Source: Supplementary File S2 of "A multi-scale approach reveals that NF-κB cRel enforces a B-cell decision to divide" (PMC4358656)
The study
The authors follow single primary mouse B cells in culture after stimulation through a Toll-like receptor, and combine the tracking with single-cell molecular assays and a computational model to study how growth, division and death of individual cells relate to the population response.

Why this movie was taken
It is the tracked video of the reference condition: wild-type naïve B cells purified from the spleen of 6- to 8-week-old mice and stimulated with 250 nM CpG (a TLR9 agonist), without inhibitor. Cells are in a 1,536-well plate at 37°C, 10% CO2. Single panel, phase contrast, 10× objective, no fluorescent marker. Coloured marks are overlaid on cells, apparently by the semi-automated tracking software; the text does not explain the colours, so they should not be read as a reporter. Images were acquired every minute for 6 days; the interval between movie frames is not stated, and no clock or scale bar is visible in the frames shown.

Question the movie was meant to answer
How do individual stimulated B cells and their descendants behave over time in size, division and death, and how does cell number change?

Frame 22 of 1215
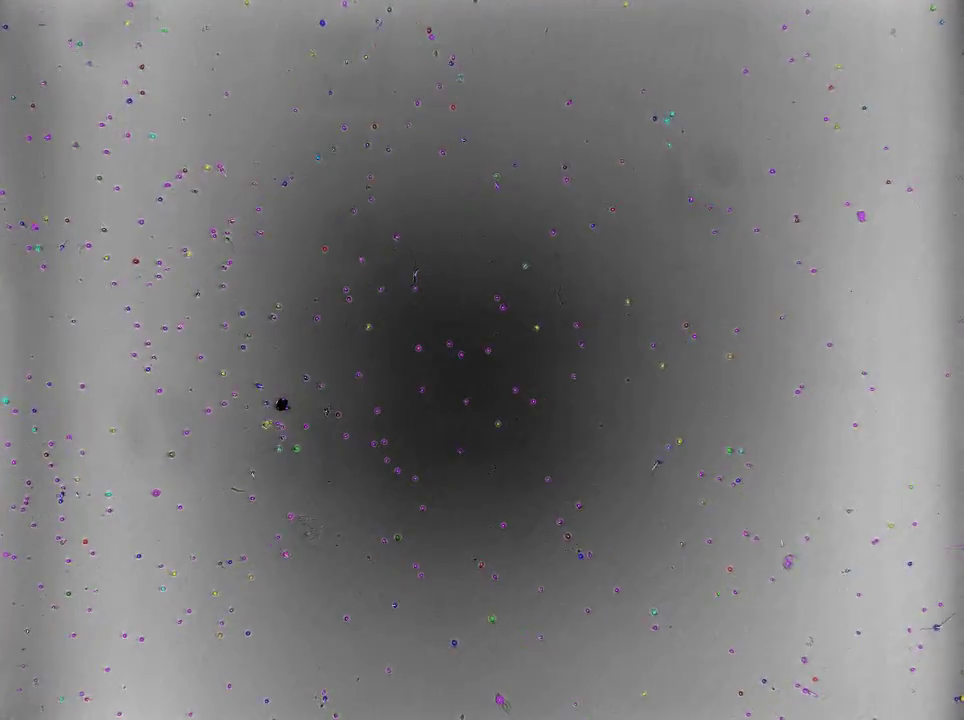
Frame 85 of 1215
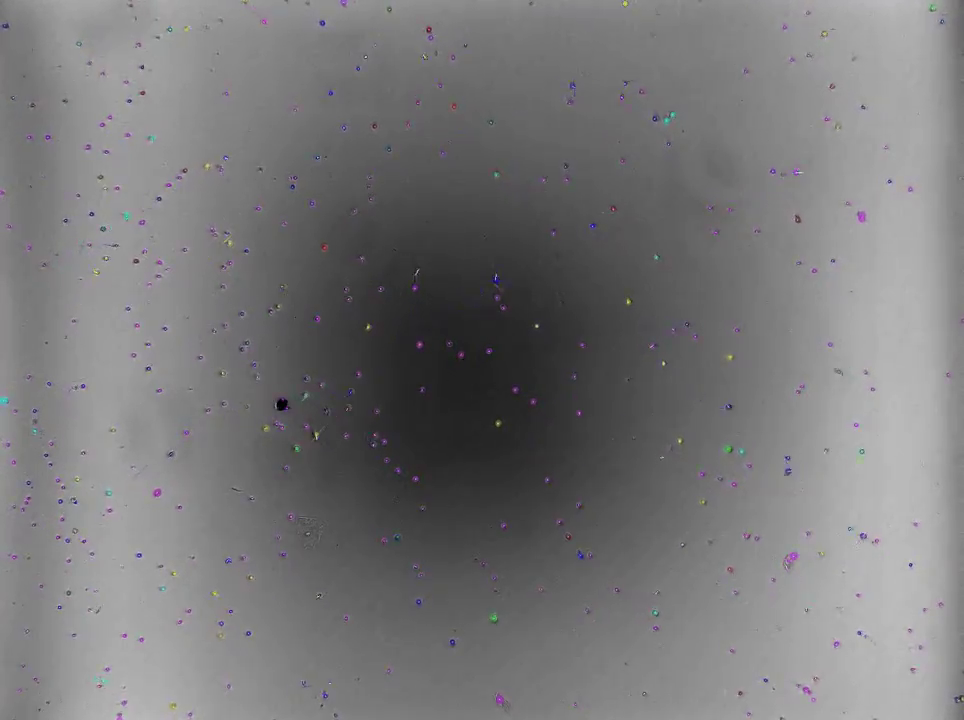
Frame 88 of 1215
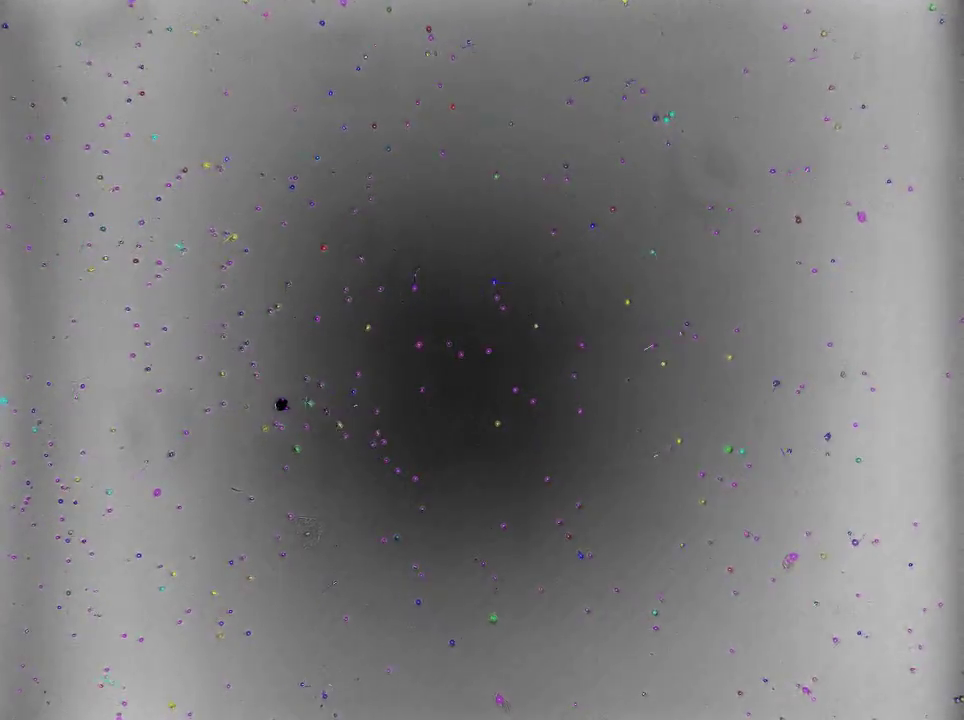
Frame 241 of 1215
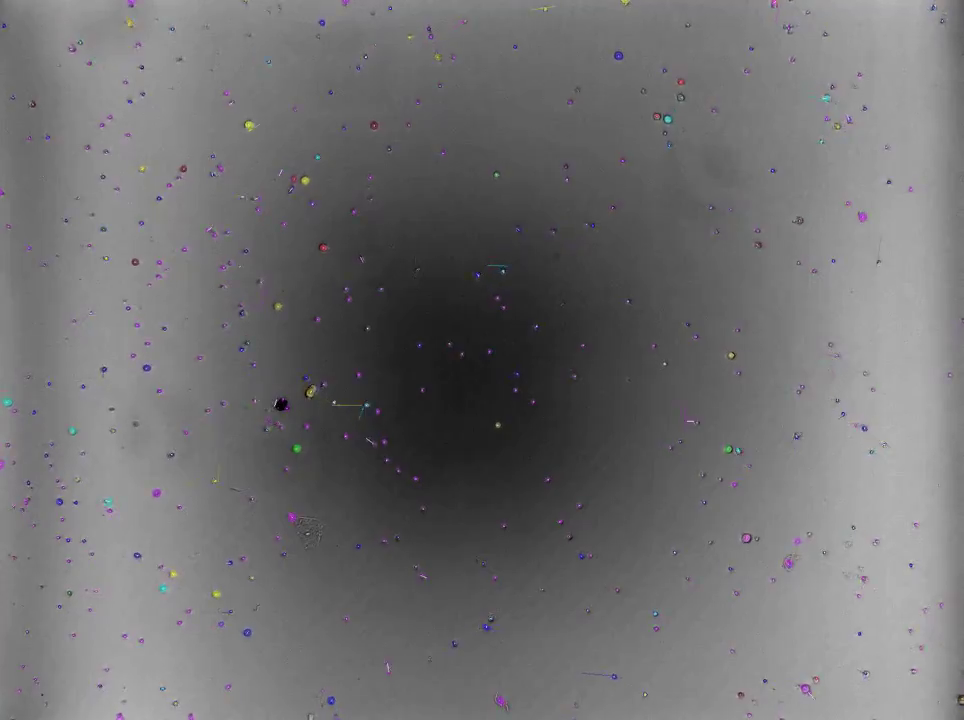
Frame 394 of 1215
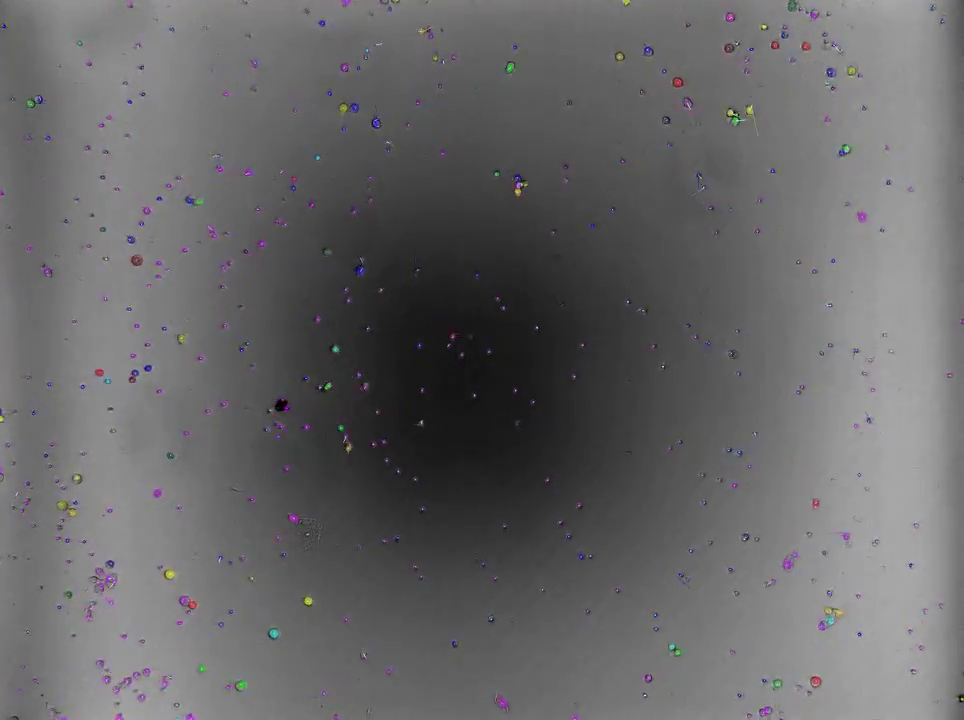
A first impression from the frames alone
Some B cells grow and then die or collapse without a visible division. Seen: the central cell looks enlarged from about frame 104 and stays round until about 312. It then becomes a pale ragged remnant without splitting. The blast beside the debris enlarges in place through about 243. By 278 a body carrying the same kind of track mark lies a short way off, then looks small and holds its place to the end. Established in other work: cells that start growing are largely protected from death. Inference: these may be exceptions in which growth starts but protection or cell-cycle entry fails. An unseen division of the second cell is possible.

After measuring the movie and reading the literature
A few B cells enlarge, then die undivided
Two stimulated mouse B cells enlarged somewhat and then collapsed without splitting, a minority fate that the source paper already counts (about 12% of growing founder cells), although one check suggests that these two grew less than cells that went on to divide.

What cannot be shown here comes first. There is no death dye or cell-cycle reporter, and the paper's volume tracks are not in the movie. Death is inferred from collapse, and the cause is untested. A size check also came out partly against the claim.

The first reader saw two B cells enlarge and then collapse without dividing. The missing division is well supported in both. The central cell was round at frame 316, bleb-like by 322, and then a ragged, fading remnant. The cell beside the debris began shrinking in place, then moved about 50 pixels and settled as a small fixed body. It was a single body in every stored frame, so the small later body is the same cell. Divisions elsewhere show an obvious pair within a few frames, in ten cells checked by eye.

Enlargement is less certain. The second cell's track mark more than doubled, and its peak lies within the range of dividing cells. But with a fixed grey threshold both named cells grew only about 1.3-fold, while five dividing cells grew 2.7- to 5.4-fold. My earlier threefold figure for the central cell came from a measure that picks up only the bright centre of the early ring, and I withdraw it. Inert controls mostly shrank on the fixed-threshold measure, so it may underread growth. One or both cells may be mildly swollen non-growers, nearly all of which die in the paper.

In all, 4 of 25 screened cells in this movie collapsed undivided, 10 divided, 1 was debris and 10 were unclear. Only one of the four, at (728,448), grew clearly in grey, and it touched neighbours. The screen favours stationary cells, so this is no rate. By eye there were at least 6 clean cases among 14 candidates in the cRel-deficient movie, 1 of 4 with rapamycin and 0 of 7 at low CpG.

The source paper already reports the phenomenon. Figure 3C shows about 12% of growing founders dying, and Figure 6 plots this fraction in all four conditions, rising to about 40% without cRel. A separate B-cell study shows a cell that seemed to grow before dying and blames a segmentation effect, which is a fair warning here.

The one loose end is the rule labelling cells that grew and then decreased in size as non-growing. It could hide some such deaths, but it is untested. The finding is ordinary and already counted.

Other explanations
(1) Unseen division: about 3% each. Against: single body at every stored frame; mark kept (green) or body blebbing in place (central); control divisions visible.
(2) Non-growers with mild swelling, so no exception to protection: about 40% green, 55% central. For: 1.3x grey change, central size falling again before death, and 96% of generation-0 non-growers die (read by eye). Against: mark size like that of dividing cells (green), inert controls shrinking on the same measure.
(3) Overlay change only: central about 15%, green about 5%. For: inert neighbours' marks vary too. Against: some grey increase in both.
(4) Living cell returning to small size: about 5% green. Against: motionless from 301 on.
(5) Track swap onto another body: about 3% green. Against: continuous path.

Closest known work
PMC4358656 (source, opened): nearest. Same movie and same phenomenon, counted in four conditions. Left over: only which cells, and their collapse morphology; not a new finding.
PMC3880260 (opened, passages): B cell 'having substantial growth but which eventually died rather than divide', treated as fluorescence segmentation bias. It warns, as my a check does, that apparent growth before death can be a contour effect.
PMC12139899 (opened, passages): CpG/LPS B cells by quantitative phase imaging; cites protection of growing cells and follows growers.

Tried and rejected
Mark area as size for the central cell: neighbours vary as much. Half-maximum area as proof of threefold growth: withdrawn, it picks only the bright centre of the early ring and the fixed-threshold measure gives 1.3x. First tracker lost the green cell when it moved; replaced. One script failed on an empty slice and was rerun. Census rates and genotype comparison: rejected, as viewing showed reused hues, swaps and debris.

